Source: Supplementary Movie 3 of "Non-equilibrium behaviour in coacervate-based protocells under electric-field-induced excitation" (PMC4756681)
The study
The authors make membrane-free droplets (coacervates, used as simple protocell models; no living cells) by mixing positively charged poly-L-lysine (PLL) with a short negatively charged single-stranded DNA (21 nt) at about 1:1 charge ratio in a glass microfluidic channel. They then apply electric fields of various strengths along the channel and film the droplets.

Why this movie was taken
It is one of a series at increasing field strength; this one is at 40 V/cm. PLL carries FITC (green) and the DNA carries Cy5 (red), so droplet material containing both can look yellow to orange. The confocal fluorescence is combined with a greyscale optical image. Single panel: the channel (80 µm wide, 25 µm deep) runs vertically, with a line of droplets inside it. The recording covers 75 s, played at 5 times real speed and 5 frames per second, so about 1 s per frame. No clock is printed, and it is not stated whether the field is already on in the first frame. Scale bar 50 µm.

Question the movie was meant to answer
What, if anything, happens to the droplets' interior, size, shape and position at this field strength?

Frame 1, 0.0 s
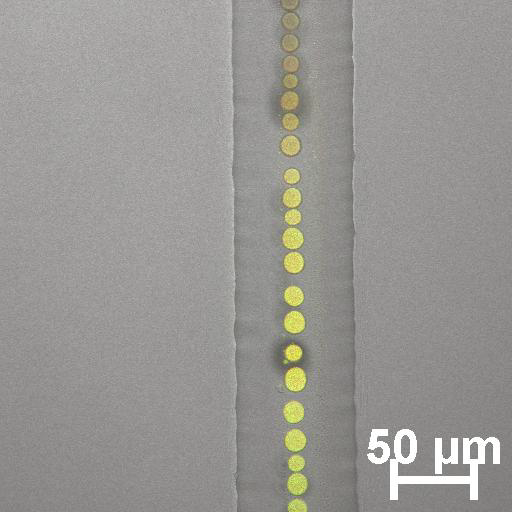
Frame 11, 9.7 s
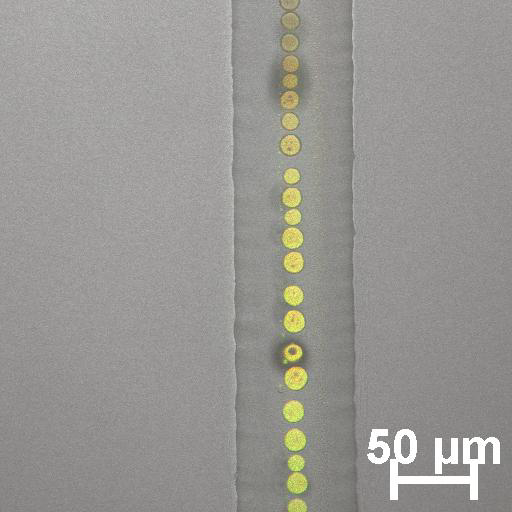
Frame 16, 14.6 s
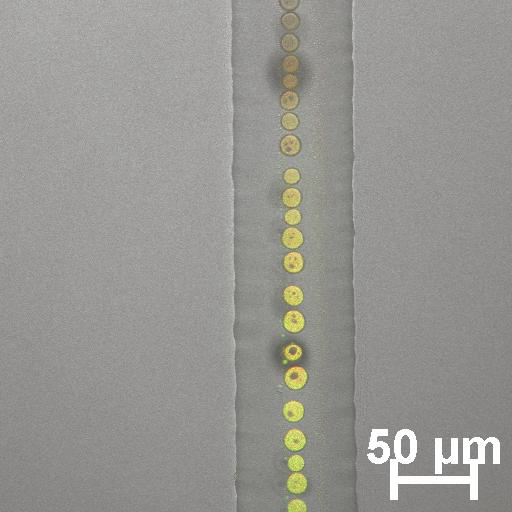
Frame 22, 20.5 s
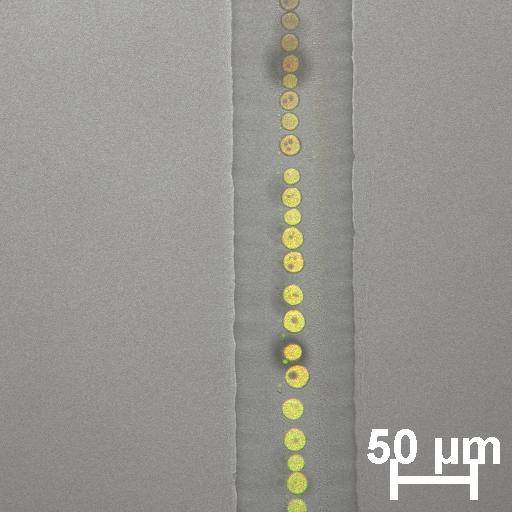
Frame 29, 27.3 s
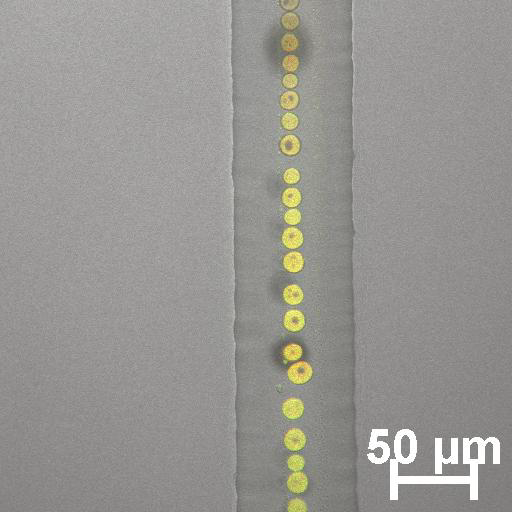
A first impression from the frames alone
Vacuoles may favour droplets that lie under or beside an out-of-focus body. The first droplet to open a vacuole is among the smaller ones, which breaks the size trend, but it sits in a strong dark halo from the first frame, and its merged product cycles fastest. At the far end, pockets appear in successive droplets around the time the large dark body overlies them, and those droplets look mostly uniform after it has passed. A nearby droplet above or below could concentrate the field, or supply ions or contact, so proximity as well as diameter might set vacuolation. The far-end droplets are dim, and shading by the body could mimic or exaggerate dark spots.

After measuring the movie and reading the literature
Pockets follow a drifting shadow in three small droplets
As a blurred dark body, probably another droplet above or below the row, drifted past small droplets in an electric field, three of the five exposed ones opened water pockets around its passage, but across all droplets size explained the pockets better, the lower field did not repeat it, and cause remains untested.

The reader proposed that droplets under or beside an out-of-focus body vacuolate preferentially. What is missing comes first: there is no z-stack, only one passage of one large body at 40 V/cm, and only two small droplets there that no body overlay. Cause cannot be tested.

What is seen: the dark body rests near y 102 until frame 7, then climbs the row and stops near frame 62, which probably marks the field on and off (inference). Of five droplets below 22 px that it or another body overlay, three opened pockets and two did not; of two not overlain, none did (p 0.29). In the three, pockets were deepest while the body was over them, and by eye they opened in the order of its arrival, although software onsets do not keep that order. Both dyes drop to 63-73% of the surrounding matrix, and a droplet shaded before motion began was uniform, so shading is not the cause. One of the three disappears in the body's position, so the body is probably another droplet.

What counts against it: all ten tested droplets above 22 px opened whether exposed or not. One small droplet lay under the body and never opened; a 23 px droplet deepened only after the body left; the edge droplet showed a pocket before the body came. Over 20 droplets depth follows diameter (r 0.80), and halo adds nothing at fixed diameter (partial r -0.13 to -0.32). At 30 V/cm exposed droplets opened 1 of 4, unexposed 3 of 16. At 50 V/cm an early association (p 0.034) goes when large haloed or merged droplets are left out.

What counts against my size reading: matching each of eight exposed droplets to its own body trace gives p 0.046, and four small ones rank 1 of 24, though a time-shift test is weak (6 of 54). Large droplets open anyway, so the overall correlation is a poor test of a near-threshold effect.

The always-haloed droplet is mid-sized and only joint first; its merged product is large enough for fast cycling.

The paper shows the shadows but does not discuss them, and calls nucleation random. Droplets interact electrically in another coacervate (PMC9372540); I found no report of neighbour-triggered vacuoles. Size with coincidence is the likelier account; a local trigger remains possible at about one in four.

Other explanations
1. Real proximity effect near threshold (higher local field, ions, contact or flow), about 25%. For: 3 of 5 against 0 of 2 small droplets, timing in droplets 1-3; at 50 V/cm droplet 1 (21.3 px), next to the dark body, shows brief pockets at frames 7-10 before similar-sized 2 and 5. Against: droplets 4, 5, 8 and edge droplet 0, no clear repeat at 30 V/cm, time shift 6 of 54. Which cause would act is untested.
2. The body moves or tilts droplets and brings existing pockets into the focal plane, about 7%. For: one confocal plane only. Against: no width trend at passage. Not excluded without z-stacks.
3. Shading makes false spots, about 3%. Against: deficits in red and green after subtracting blue, uniform shaded droplet 5 before motion. Dimness and compression do blur onset times, by up to about 8 frames between eye and software.
4. Droplet 15 alone: its body arrived late in the 30 V/cm movie and stayed; field and halo changed together, so early onset at 40 V/cm cannot be assigned. The merged product is among the largest, so size is enough for fast cycling.

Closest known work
PMC4756681 (source, opened): same droplets and vacuole cycles; nucleation called random; no proximity effect. Nearest outside paper: PMC9372540 (opened, passages): coacervate droplets in fields of about 20 V/cm interact as dipoles and form chains, so droplets influence each other electrically; no vacuoles in the passages read. PMC10275875 (opened, passages): enzyme-driven vacuole growth and popping in DNA droplets with an osmotic model; same cycle, no field, no neighbour effect in the passages read. PMC4938614 (search hit only): contacting vesicles in a pulsed field, a lead only. Seven searches gave no paper on neighbour-triggered vacuoles in coacervates. Left as possibly new: only the coincidence of pockets with a passing droplet in three small droplets.

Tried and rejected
First cavity-area metric gave false onsets at frame 1 in dim droplets from edge contamination; replaced by depth normalised to each droplet's early radial profile. Droplets 15 and 21 still have high baselines (0.26, 0.32), and droplet 5's pockets, visible at frame 8, pass threshold only at 21. Swap test with droplets 6 and 8 gave rank 11 of 720, but those two had little halo. In a check, droplets 16, 19 and 20 were left out at 40 V/cm because they merge; exposure and size cut-offs were chosen after seeing the data, so p values are descriptive. A check uses centre-halo exposure, so droplets with a body just beside them count as unexposed. Halo darkness is read beside the droplet and may include its own refraction.

